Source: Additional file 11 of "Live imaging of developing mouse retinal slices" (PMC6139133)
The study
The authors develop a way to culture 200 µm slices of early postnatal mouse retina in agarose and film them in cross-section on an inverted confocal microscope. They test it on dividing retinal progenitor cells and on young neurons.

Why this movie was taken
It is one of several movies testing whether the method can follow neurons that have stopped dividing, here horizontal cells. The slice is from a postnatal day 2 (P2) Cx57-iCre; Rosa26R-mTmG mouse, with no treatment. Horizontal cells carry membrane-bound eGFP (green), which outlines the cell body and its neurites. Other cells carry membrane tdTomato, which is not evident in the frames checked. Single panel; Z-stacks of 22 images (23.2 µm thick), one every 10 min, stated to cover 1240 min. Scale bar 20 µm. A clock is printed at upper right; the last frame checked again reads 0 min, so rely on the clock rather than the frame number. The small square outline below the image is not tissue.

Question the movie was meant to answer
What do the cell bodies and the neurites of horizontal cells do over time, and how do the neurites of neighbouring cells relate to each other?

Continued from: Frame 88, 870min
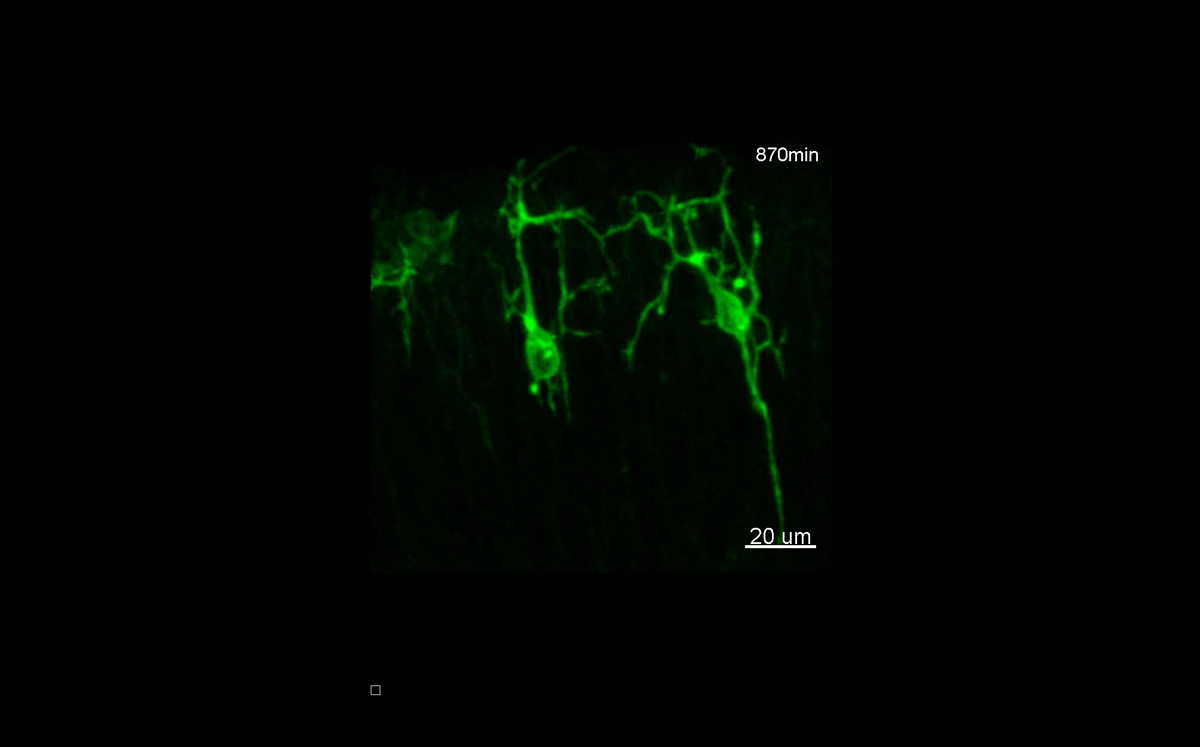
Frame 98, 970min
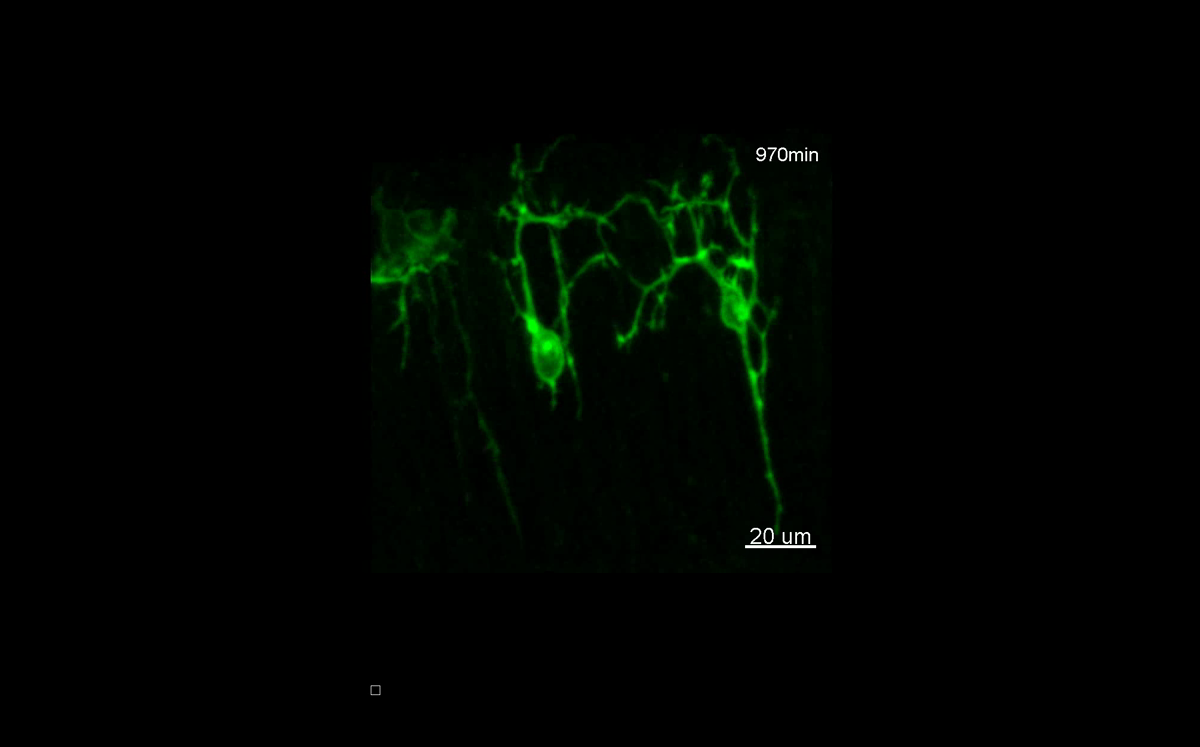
The horizontal cells are probing again across the gap where the deep link failed, so any repulsion there was local or short-lived. A fine process beside the first cell loses its deeper stub by about 920 min, while its upper, tufted branch grows into a smooth arch toward the neighbour and from about 930 to 940 min meets or overlaps the lengthening twig at the bridge's vertex. By 950 min the neighbour sends a thin sprout toward the same spot from its lower branch, which bends sharply there. This could be new branching or a pull from an adhering tip; the last few micrometres are too faint to call joined.

The bridge persists, its neighbour side relaxing into an arch. The neighbour's lower branch adds side twigs, and its basal process surges to the edge of the imaged field by 900 min but falls back within 10 min, for little net growth.

The presumed third cell extends a fine basal process about 25 µm, fastest before 920 min. This progressive tip advance favours real growth over drift. Two rounded bodies are outlined above this arbor by about 950 min, so its processes may come from more than one cell. The first cell meanwhile prunes its basal tuft to one short process.

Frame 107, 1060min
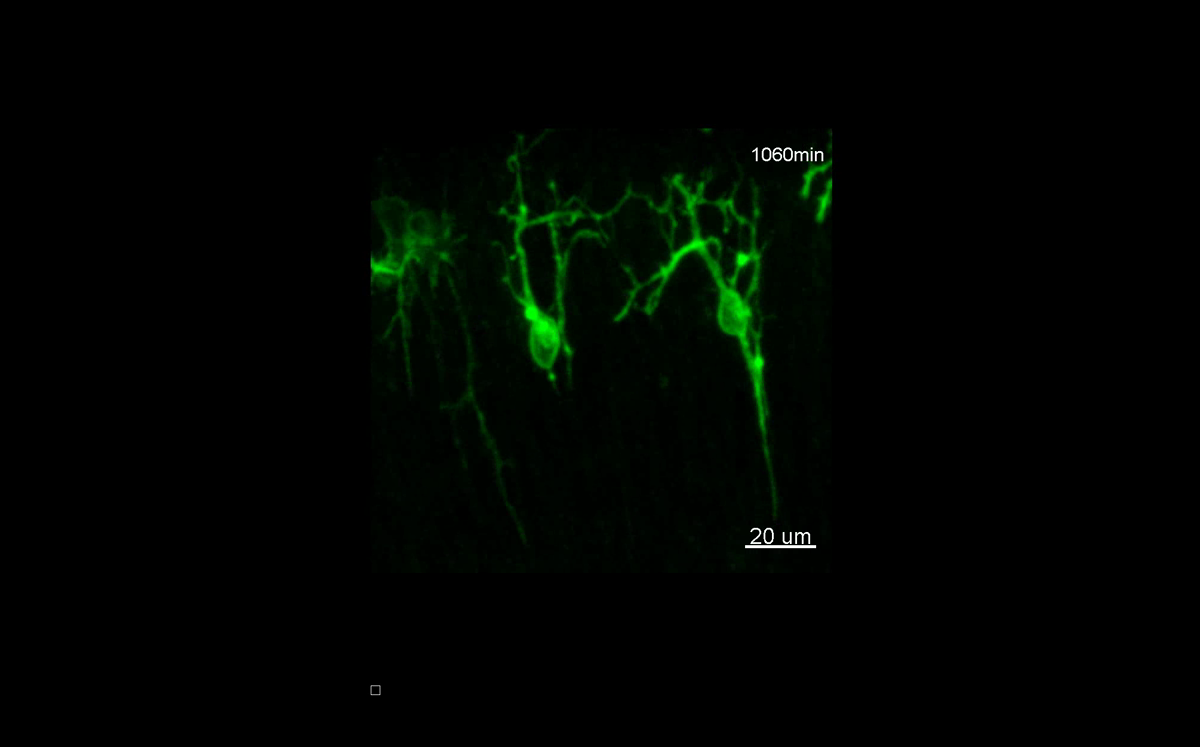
The horizontal cells make another deep link and lose it within about an hour. The sprout from the neighbour's lower branch meets the twig at the bridge's vertex rather than the arched process as I had suggested. They form a faint strand by 1000 min that is clearer and straighter from 1020 to 1040 min. By 1060 min it has parted, leaving a stub of roughly 5 µm on the lower branch, whose bend eases. That favours tension from an attached tip over simple branching. If the vertex twig belongs to the neighbour's own long neurite, this was contact between sister branches, so its loss need not be repulsion between cells. The arch keeps a forked tip nearby.

The bridge persists but is thin. The neighbour gathers its parallel apical neurites into a thicker trunk, thickens its lower branch, and draws its basal strands together while that process shortens slightly.

From 1030 min, thick labelled neurites appear beyond the neighbour, probably from a fourth cell arriving by growth or drift.

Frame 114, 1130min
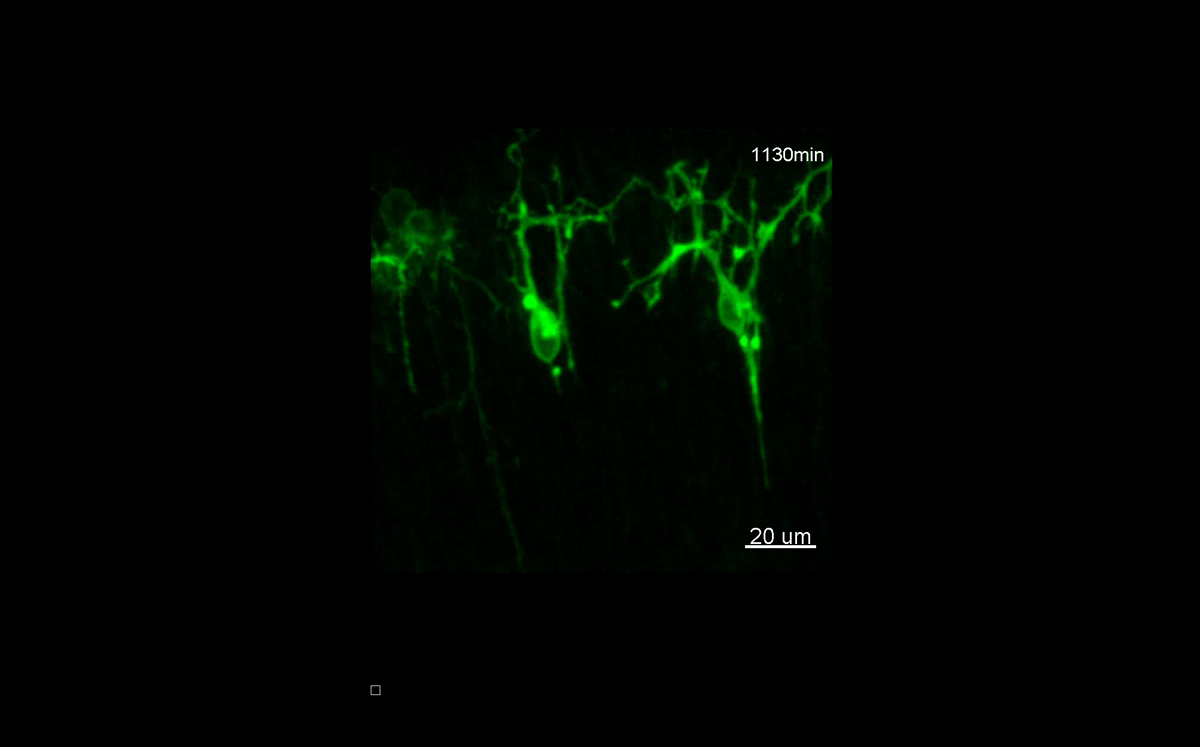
A newcomer now engages the neighbour from the opposite side. The presumed fourth cell drives a thick, branching neurite about 15 µm toward it, mostly after 1080 min, and by 1120 to 1130 min this meets or overlaps the neighbour's outer apical neurite. The progressive tip advance favours growth over drift. No immediate recoil is seen, as when the first bridge formed, though contact remains unproven.

The first bridge persists, pulled into a tent-like peak between straighter limbs, while its end at the first cell thickens. Below it, the arched process withdraws to a stub under the bridge, and the twig and sprout do not visibly rejoin.

The neighbour shortens its basal process by some 7 µm beyond the slight apical shift shared by both somata. Bright swellings there lie closer to the soma, perhaps membrane being drawn back during retraction. The first cell also accumulates label: the upper half of its soma and a bulb at its apical neck become very bright, which could be internalised membrane or a sign of stress late in a long imaging run.

The presumed third cell extends its basal process out of view and sends a new fine branch toward the first cell, stopping short of its soma.

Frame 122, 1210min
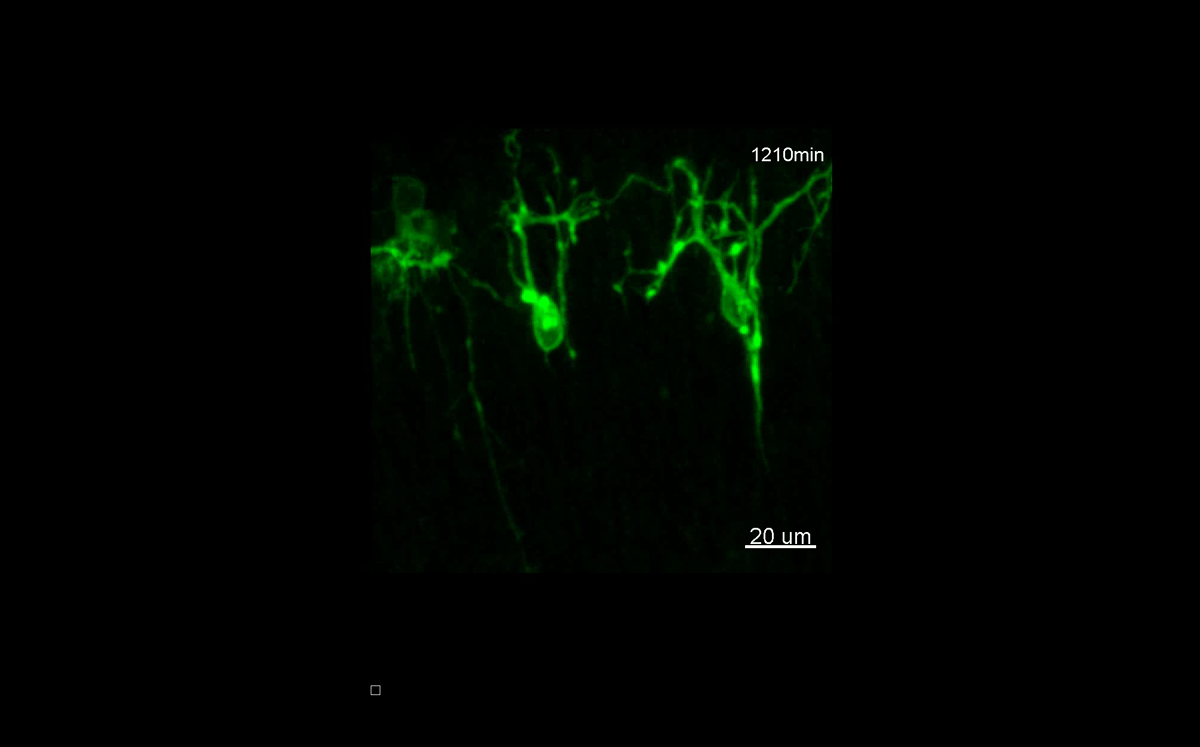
All neighbouring horizontal cells now appear linked, yet each link keeps being remodelled. The presumed third cell extends its fine branch to the first cell's apical neck by about 1160 to 1170 min and keeps it close there, though its tip is faint at 1210 min. It also thickens lateral neurites below its body. The presumed fourth cell stays engaged with the neighbour's outer apical neurite; its shaft thins and straightens, twigs spread around the meeting point, and a separate branch grows basally about 15 µm. None of these meetings brings prompt recoil.

The first bridge survives, but its thick end at the first cell frays into fine strands by 1210 min, so that consolidation was temporary.

The neighbour's lower branch changes its leading tip: a looped side twig becomes the thick, club-ended shaft, while the former tip becomes a thin forked offshoot. Probably cytoskeleton and membrane are being redirected.

A new swelling farther down the neighbour's basal process from 1170 min weakens my idea of membrane being drawn back. Somata shift together slightly, probably drift.

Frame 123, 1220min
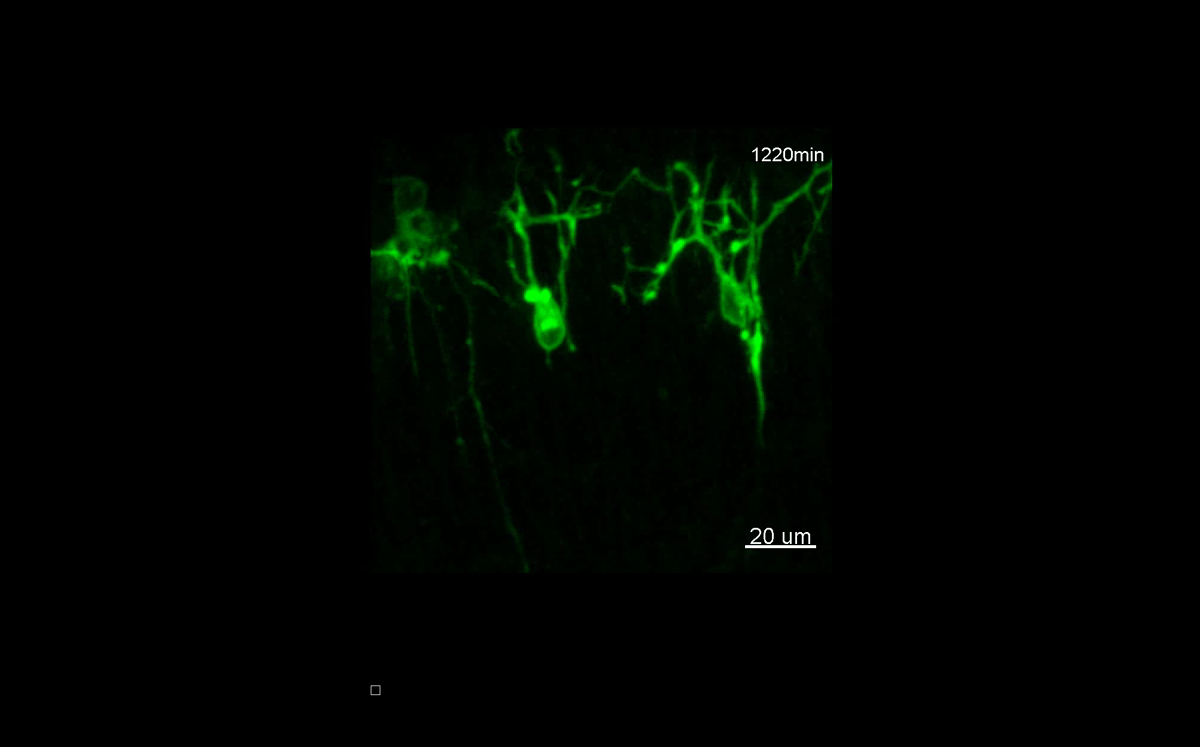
The horizontal cells keep their apical bridge while shedding length from deeper probes. The frayed end of the bridge resolves within 10 min: one fine strand now runs from the fork of the first cell's lateral branch into the bridge, separate from that branch's tapered tip. The fraying therefore did not lead to detachment, although the projection cannot prove that the membranes touch.

The neighbour's basal process loses about 7 µm of visible length while its soma barely moves, and its bright swellings gather into one thick segment nearer the soma. This partly revives my idea of membrane being drawn back during retraction, though the faint tip may simply have left focus. The fourth cell's basal branch also shortens by a few micrometres, yet its main shaft still meets the neighbour's outer neurite. The lower branch's thin offshoot loses visible continuity with its curved tip, while the club-ended shaft persists, consistent with the proposed switch in leading tip.

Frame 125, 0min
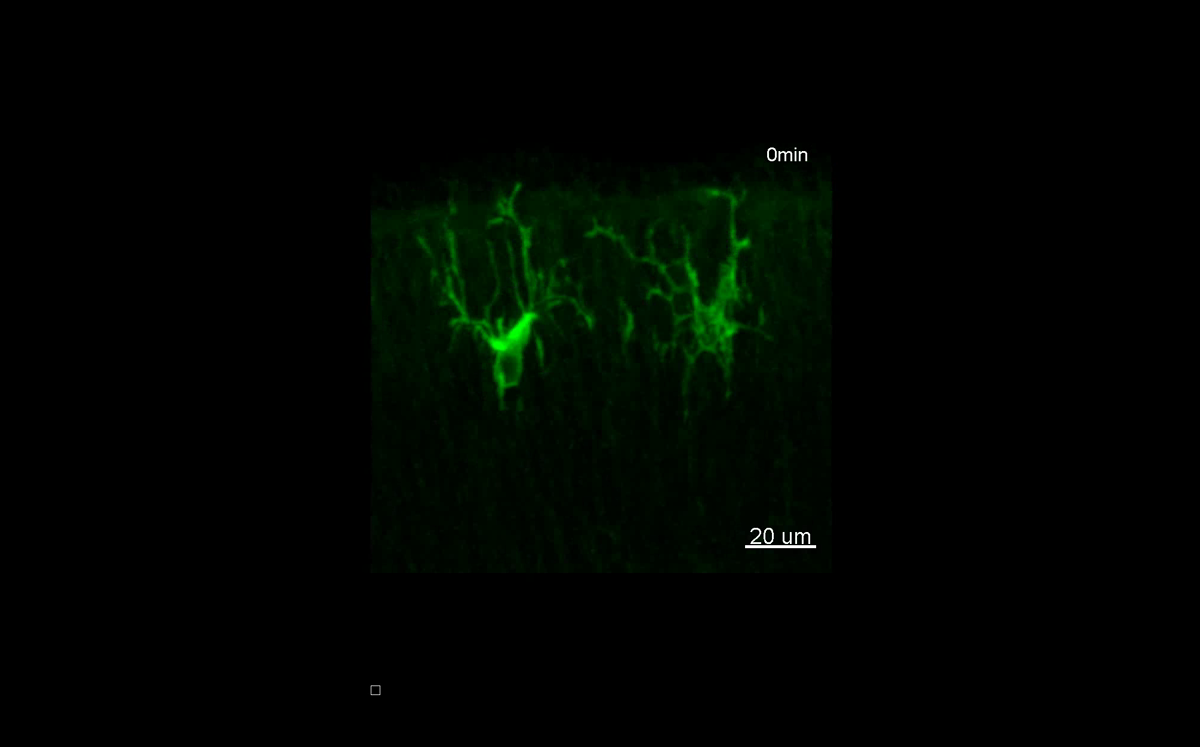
The horizontal cells do not revert to their starting shapes: the movie has looped back to 0 min, so this jump is not retraction or loss of the late arbors. The image shown at 1230 min repeats that of 1220 min, so its exact match is not a pause in remodelling, and 1220 min is the last real view.

The return to the start shows the net outcome. The two original cells replaced many fine, separate neurites with fewer, thicker trunks carrying lateral branches and one long-lasting apical bridge. Their somata ended about 5 to 15 µm away, partly through shared drift, so neurites did most of the exploring. The first cell also ends with bright deposits in its soma and apical neck that were not inside the soma at the start.

This fits early lateral arbor building, with a depth difference in how neighbours treat each other: apical meetings lasted, while deeper ones repeatedly parted. That is neither simple mutual exclusion nor simple adhesion, and true membrane contact remains unproven.

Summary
Horizontal cells in this P2 slice explore with their neurites while their somata stay nearly in place. At 0 min, two labelled cells carry many fine, mostly vertical neurites and show no clear contact. The neighbour strengthens one long neurite, which meets or overlaps the first cell's apical arbor by about 100 min. This bridge straightens by 280 to 430 min, sags by 570 min and is still present, repeatedly reshaped, at 1220 min. Deeper links are briefer and recur: apparently continuous strands form at about 110 to 150, 190, 410, 710, 840 to 850 and 1000 to 1050 min, and each parts. The neighbour also drives a basal process deep into the retina until about 640 to 650 min, then partly withdraws it. A faint rounded body lies beyond the first cell from about 50 min; an arbor appears beneath it from 600 min, probably from one or two further cells. A fourth set of neurites enters from 1030 min, and both late arbors extend toward the original pair. By the end, thicker trunks with lateral branches replace many fine neurites, probably through selective stabilisation and pruning. This fits early lateral arbor building. The final 0 min frame is a loop.

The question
The movie answers this partly. It is clear on motion: somata end within about 5 to 15 µm of their starting positions, partly through shared drift, and change shape, while neurites grow, branch, retract and regrow by tens of micrometres (0, 430, 770 and 1130 min). Neighbouring neurites do not simply avoid each other. They meet or overlap, and the apical bridge lasts over 1100 min (about 100 to 1220 min), whereas deep strands part repeatedly, twice within 10 to 20 min (710 to 720 min and 850 to 870 min). Later arrivals meet without prompt recoil (1120 to 1210 min). In a companion P2 movie, outlined territories of two neighbours also overlap, and that overlap shrinks over 460 min. The projection cannot prove membrane contact or assign every branch to a cell, and two main cells without treatment cannot establish a rule for attraction or repulsion.

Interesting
1. The apical bridge outlasts several deeper links. Apical meetings may be adhesive, the shaft may be better supported, or deep branches may repel. Confidence is high that the bridge persists and that deep strands repeatedly part in projection, low for adhesion or repulsion. Two-colour sparse labelling with super-resolution imaging would test contact; laser cutting would test tension; joint loss of MEGF10 and MEGF11, which disrupts horizontal cell spacing (PMC5075539), would test repulsion.

2. The neighbour's basal process reaches more than 50 µm below its soma, then shortens while the soma barely follows. It may sample deep cues, or be a remnant of migration. Confidence is high for growth, moderate for retraction because tips may leave focus. Microtubule reporters and deeper stacks would help.

3. The first cell's soma gains bright internal spots from about 720 to 750 min, which spread to a bulb at its apical neck by 1130 min, while swellings form along the neighbour's basal process. This may be membrane taken up from pruned neurites, or stress from long imaging. Confidence is high for the accumulation, low for its cause. Lysosome or endosome markers and lower light exposure would separate these.

4. The neighbour's own branches arch together at 430 min and form ladder-like twigs at 770 min, suggesting weak self-avoidance at this age. Confidence is low to moderate, since these may be overlaps. Single-cell labelling across ages would test it, as would loss of the gamma-protocadherins that mediate self-avoidance in starburst amacrine cells (PMC4548410).

